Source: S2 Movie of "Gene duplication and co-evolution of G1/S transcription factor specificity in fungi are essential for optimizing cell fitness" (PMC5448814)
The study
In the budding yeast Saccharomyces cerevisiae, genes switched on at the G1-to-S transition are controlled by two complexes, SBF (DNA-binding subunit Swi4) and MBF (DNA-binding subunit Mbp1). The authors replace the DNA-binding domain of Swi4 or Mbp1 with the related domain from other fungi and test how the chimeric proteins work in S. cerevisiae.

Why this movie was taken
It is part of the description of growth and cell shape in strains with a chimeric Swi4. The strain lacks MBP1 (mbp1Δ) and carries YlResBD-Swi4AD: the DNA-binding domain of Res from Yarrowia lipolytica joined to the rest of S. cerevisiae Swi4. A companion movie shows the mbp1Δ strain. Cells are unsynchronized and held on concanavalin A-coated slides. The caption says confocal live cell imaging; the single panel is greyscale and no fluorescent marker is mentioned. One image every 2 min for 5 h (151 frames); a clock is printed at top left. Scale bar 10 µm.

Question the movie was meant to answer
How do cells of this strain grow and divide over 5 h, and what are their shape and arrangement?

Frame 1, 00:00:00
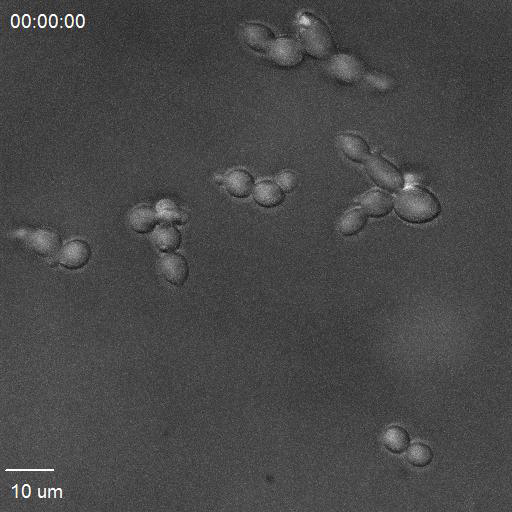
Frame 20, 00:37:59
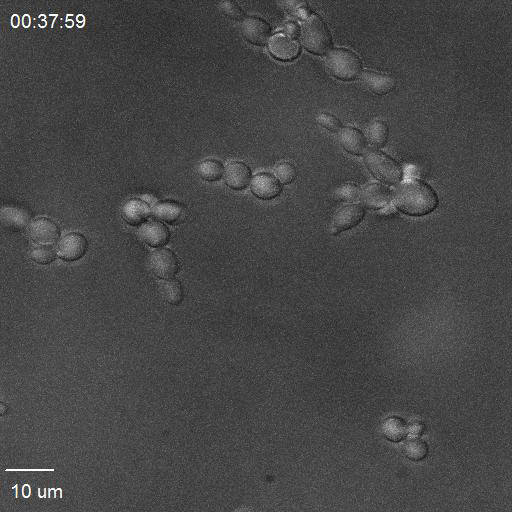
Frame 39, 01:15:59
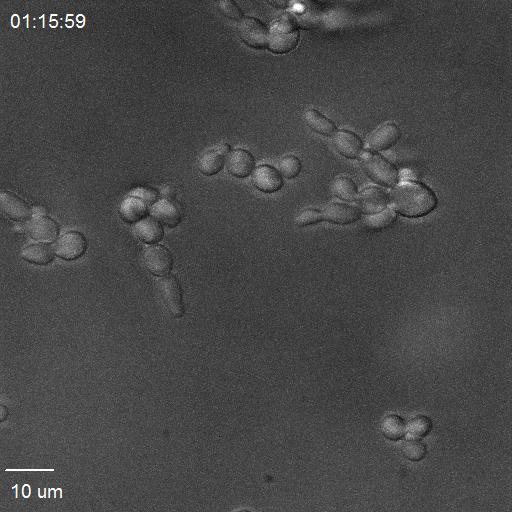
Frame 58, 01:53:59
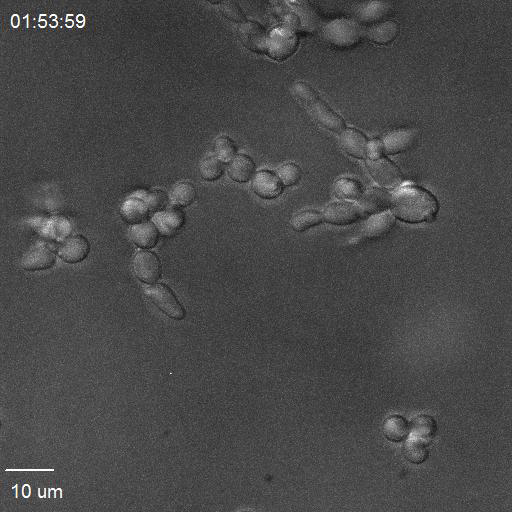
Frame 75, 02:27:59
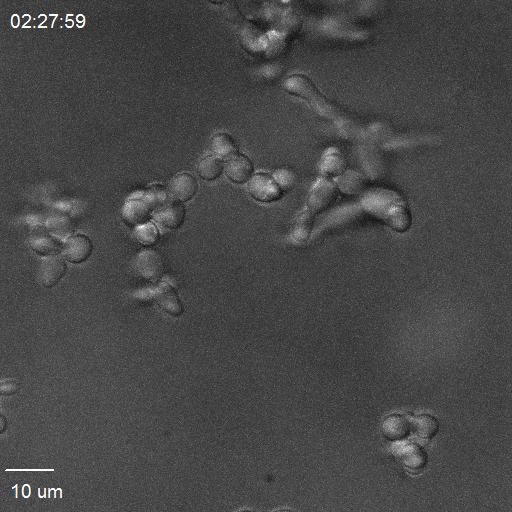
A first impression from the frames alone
Bud shape may follow lineage position: first buds of attached daughters are narrow, later buds of mothers are broad. Seen: in the upper arm, the bud at the free tip of the terminal cell becomes slender, while a bud beginning within minutes at the junction with the cell behind it becomes a broad oval. In the lower arm, the bud at the inner junction rounds up, while the outer cell's free-tip bud is slender. The swollen cell's first observed bud becomes narrow and its second broad. The notes treat shape differences as cell-to-cell variability. Inference: much of it could be ordered by whether the budding cell is a virgin daughter or an experienced mother. Daughter-specific regulators such as Ace2 and Ash1 are known to lower G1 cyclin input in daughters, so a weak hybrid SBF might leave daughters' buds longer in apical growth. Only a few cases are traceable, several parentages are assumed, and the swollen cell's budding history before the movie is unknown.

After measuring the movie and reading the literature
Slender and round buds: birth order not shown
In a slow-growing engineered yeast strain, neighbouring cells can form slender and rounded buds side by side, but the movie does not show that this depends on whether the budding cell is a new daughter or an experienced mother, and bud shape differs more between clumps.

The decisive test cannot be made: this greyscale movie has no bud scars, nuclei or neck marker, so no measured bud has proven parentage. What follows describes shapes and probable parents in one field.

The strain has a weakened SBF and no MBF. The first reader saw slender and rounded buds side by side in a branched clump and proposed that slender buds are daughters' first buds and broad ones mothers' later buds.

The side-by-side contrast is real in the two in-focus pairs. In the upper arm, buds start 2-6 min apart; by frame 30 the tip bud has a length/width of 2.6 and the junction bud 1.7 by outline. In the lower arm it is 2.1-2.2 against 1.5-1.8. Both pairs favour the reader, 2 of 2, on presumed ages. A third, the swollen cell and its movie-born daughter, looked supportive by eye but is too defocused: 1.20-1.24 against 1.1-1.2.

Three observations speak against birth order as the main rule. The chain's second bud is round, 1.0-1.05, and probably belongs to a daughter born in the movie, though the mother is not excluded. The swollen cell's first observed bud is narrower (1.6-2.3 by method) than its second, yet that cell had probably budded before the movie, because it appears joined to both arms. And the upper "broad" bud becomes a spindle by frames 60-68, so its class depends on when it is read.

Counted by clump, 5 of 8 buds in the branched group and column reach a ratio of 2 (6 of 8 including the late spindle), against 0 of 4 in the chain and left group. These are only two clumps each. Bud position is no better a rule: 3 of 5 in-focus free-tip buds are slender. In the mbp1Δ control one bud was measured, at 1.13-1.15.

I therefore favour differences between clumps, modified by tilt and timing, at about 60%, and leave a weak birth-order bias at about 25%. The cause is untested. The paper reports this strain as a mixture of normal, elongated and bundled cells and suggests possible G2/M defects; CLN1, CLN2 and PCL1 are low in bulk, and no pedigree analysis was found. Ace2 and Ash1 act on CLN3 and Start size in daughters; no link to bud shape was found. The nearest known case is elm1Δ fus3Δ haploids with branched chains, distal budding and simultaneous mother-daughter budding. The elongated clumps are a new case of that kind; the lineage rule is not supported.

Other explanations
The rivals can act together, so the figures do not sum to 100%.
1. Birth order: about 12% as the main rule, about 25% as a weak bias. For: 2 of 2 in-focus pairs. Against: probable daughter's first bud in the chain round (1 bud), swollen cell's first observed bud narrower than its second (1 bud, conditional), upper broad bud turning slender. Column second bud is narrow but its parent is unknown, so it counts for neither side. Mechanism indirect: Ace2/Ash1 set CLN3 and Start size, and lower Cln activity alone would predict rounder buds (established knowledge).
2. Bud position (free tip slender, junction broad): about 30% as contributor. For: 3 of 5 measured in-focus free-tip buds are slender (upper arm, lower arm, column). Against: the other 2 are round (chain 1.2, swollen cell's free pole 1.1-1.2); of junction buds, the column's second is slender. Position and presumed age are confounded in both arms.
3. Tilt, defocus or growth stage: about 40% as contributor to the size of the contrast. For: junction bud of the lower arm starts defocused, arms swing at f63-64, chain second bud is partly out of plane when first measured. Against: upper-arm buds at f18-30 are both in focus and differ in width; the chain cells still look round after the cluster rearranges by f96-110.
4. Parent size: about 15%. For: the largest cell makes one of the roundest buds. Against: the same cell made a narrower one.

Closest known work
Nearest opened: PMC4671653, haploid elm1Δ fus3Δ yeast. Same: branched attached chains, elongated cells, distal-pole budding, near-simultaneous budding of mother and daughter, very variable cell length. Different: other genes, stronger elongation (mean axial ratio 4.3); no mother/daughter difference in bud shape in the passages read. Left as new: only the unproved possibility that younger cells in elongating clumps make slimmer buds.
PMC5448814 (opened): same strain and phenotype, no pedigree.
PMC2756959 (opened): Ace2/Ash1 lower CLN3 and raise Start size in daughters; G1 timing, not bud shape.
PMC2714844, PMC8177710: search hits only, not opened.
Ten searches found no paper on first-bud versus later-bud shape.

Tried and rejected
Automated ellipse fit: snaps to the shear rim, discarded; hand outlines kept. Rim-to-rim widths rejected where a neighbouring rim is included (upper junction bud f24-36, swollen cell's first bud at one position at f44, chain second bud f60 and f66). No width was returned for one control cell. My earlier claim that the chain's two later buds exclude both parents was withdrawn: one mother could have made both, and parents are only probable. My earlier third supporting pair was withdrawn: defocused, 1.20-1.24 versus 1.1-1.2. Statistical test of shape against age: not run, no certain parentage. Lower-right pair: round by eye, overlapping, not counted. Double image at f63-64 is frame averaging across a jump.

